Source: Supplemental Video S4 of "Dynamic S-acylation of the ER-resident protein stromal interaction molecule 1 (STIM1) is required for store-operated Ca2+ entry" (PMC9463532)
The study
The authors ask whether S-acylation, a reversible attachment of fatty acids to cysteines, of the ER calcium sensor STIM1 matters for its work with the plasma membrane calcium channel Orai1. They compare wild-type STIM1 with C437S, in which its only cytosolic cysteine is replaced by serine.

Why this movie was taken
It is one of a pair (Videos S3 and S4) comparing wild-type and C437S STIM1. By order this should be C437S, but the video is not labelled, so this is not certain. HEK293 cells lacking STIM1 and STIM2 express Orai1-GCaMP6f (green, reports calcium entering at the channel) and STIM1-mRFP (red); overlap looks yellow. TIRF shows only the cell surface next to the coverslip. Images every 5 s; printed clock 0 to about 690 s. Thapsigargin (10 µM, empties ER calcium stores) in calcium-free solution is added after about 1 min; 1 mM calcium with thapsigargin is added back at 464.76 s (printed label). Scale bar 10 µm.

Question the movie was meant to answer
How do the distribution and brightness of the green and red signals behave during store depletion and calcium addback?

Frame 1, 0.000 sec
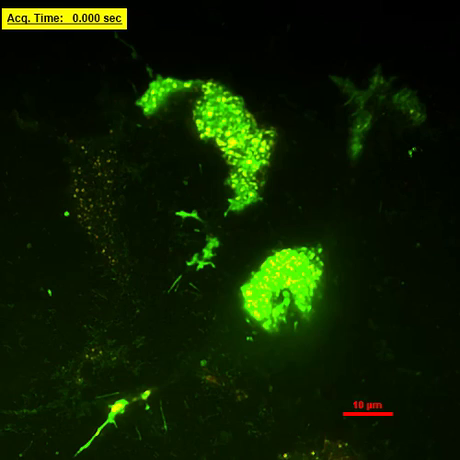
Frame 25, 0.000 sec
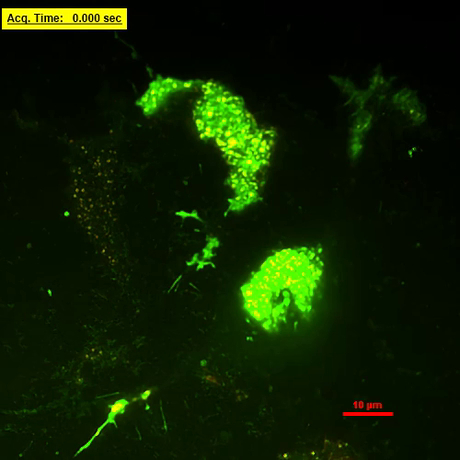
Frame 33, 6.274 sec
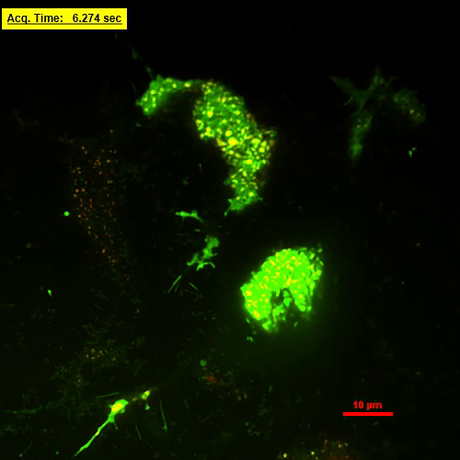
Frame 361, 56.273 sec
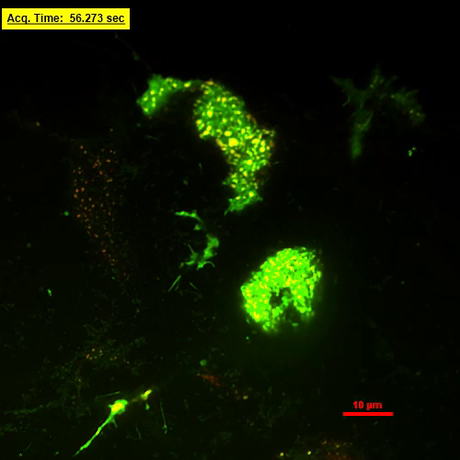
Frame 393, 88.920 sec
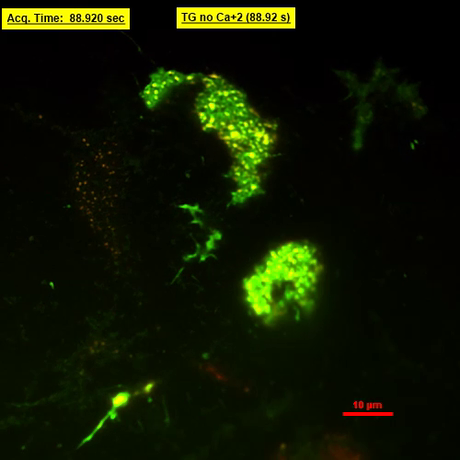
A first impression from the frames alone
Dense, long-lived STIM1-Orai1 overlap with almost no calcium signal. Frames: the main body carries overlapping patches from the start to the end, dims little when calcium is withdrawn and shows no clear rise at addback, although nearby footprints respond. The notes record about a 10% gain in the STIM1-sparser side lobe while the body stays flat, so response does not follow overlap even within one footprint. Established knowledge: STIM1 can bind Orai1 without fully opening it. Inference: these may be trapped but poorly gated channels, possibly a C437S-like defect, or channels inactivated by entry before the movie began. Genotype is not stated, and merged display data cannot exclude an insensitive reporter or high buffering.

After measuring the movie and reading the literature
Pre-clustered mutant STIM1–Orai1 cell barely responds to calcium
In one movie of cells carrying a STIM1 that cannot be fatty-acylated at cysteine 437, one cell with STIM1–Orai1 overlap from the first image brightened only about 5% when calcium was returned, not clearly more than its red control signal, while another cell of the same field that also began with overlap brightened about 33%.

The tests that would decide the proposed mechanism (reporter calibration, channel current, FRET, 2-APB, raw channels) cannot be run on this merged video, and one count goes against it. Of two large footprints whose STIM1 and Orai1 overlap from the start, one is nearly silent and one responds.

STIM1 senses an emptied ER store, gathers at contacts with the plasma membrane and opens Orai1. The first reader saw a cell with lasting overlap but little calcium signal and proposed trapped, poorly gated channels.

The genotype can be settled: this field is the C437S row of Fig. 4A and Supplemental Fig. S4.

The core observation holds for this one cell. Red and green correlate at about 0.8 early and 0.86 later. At addback the body's green rises 5.1% (95% interval 3.7-6.7) and red 4.0%; much of it arrives in a defocused frame. The rise is still above noise, peaks at 524 s and declines, so a small calcium transient remains possible. The round neighbour rises 33% with red up 5%, and a small spindle 12% with red unchanged. In the wild-type movie three of three footprints rise, including one with clusters beforehand.

Two parts fail or weaken. The lobe does not respond more than the body: 6.5% against 5.1%, and 7.4% against 6.9% without saturated pixels. 'Dims little' is uncertain: the lower body loses 16% of green in calcium-free solution while red there loses 9%, and Fig. S4's green panels show a plain fall by eye.

Weak entry is the paper's own C437S result: no significant rise at addback, a conclusion that recruitment and gating are both defective, and smaller currents. Genotype alone does not explain this cell, because the round cell carries it too. The Methods exclude cells with aggregates at rest; whether this cell was counted is not stated. Low flux, an occupied or photo-inactivated reporter, display limits or a static aggregate remain open.

Nearest known is the source paper itself. Separation of clustering, co-localization and current is also known for F394 mutants, and the paper cites a C437G mutant with puncta but reduced entry (original not opened). What is left is a single cell's behaviour.

Verdict: a weak response in one C437S cell, shown in the source paper and in line with its conclusion. The within-cell contrast is not supported, and the cause is untested.

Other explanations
1. Display clipping, merge and focus hide a modest response. For: 3-5% of body pixels clip, mainly in STIM1-bright patches; addback is defocused; red rises with green. Against: unsaturated body pixels rise only 1.069, the round cell responds despite more clipping, and Fig. S4's green panels show little recovery. About 85% as the cause of the body-lobe contrast; about 20% as the whole explanation.
2. Reporter occupied, photo-inactivated or insensitive. For: all footprints lose green between the first two acquisitions; photo-inactivation is published for Orai1-tethered indicators, with 405-nm recovery shown for GCaMP6f. Against: background falls too; the round cell uses the same reporter. Not tested; about 20%.
3. Static aggregates or an unhealthy cell. For: resting aggregates are an exclusion criterion. Against: the round cell also had overlap at rest and responds. Not tested; about 15%.
4. Channels inactivated by earlier entry. For: lower body green falls in calcium-free solution (0.838), Fig. S4 dims. Against: red falls there too (0.912), and about six minutes without calcium should allow recovery (inference). About 5%.

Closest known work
PMC9463532 (source, opened), the nearest: same cell, same weak addback, stated gating defect. What is left as new is only that one displayed cell had overlap from time 0 and stayed nearly silent, one case with a counter-example in the same field. Its ref. 26 (C437G: less entry, puncta retained) was NOT opened.
PMC8558294 (opened, passages): STIM1 F394 mutants in which clustering, co-localization and current fail to different degrees, e.g. L251S F394H with constitutive puncta, weak co-localization and tiny currents. Different residue; measured by electrophysiology.
PMC10523504 (opened, passages): Orai1-GCaMP6f with STIM1 puncta; photo-inactivation of tethered indicators. A caution, not the same result.
PMC12632593 (opened, passages): same group; excludes cells with puncta before depletion.
PMC4598629 (abstract only): F394H SOAR dimers.

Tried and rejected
Body versus lobe difference: rejected (overlapping intervals, equal without saturated pixels). STIM1 quartiles as evidence that overlap suppresses signal: rejected (bright quartiles clip, red shows the same pattern; responding wild-type cells show the same trend). First-frame drop as calcium loss: rejected (background and all cells, before any addition). Focus as the sole cause of the 5% rise: not established, since the rise outlasts the worst blur. Calibrated measurement from figure panels: not possible, files not in the sandbox.

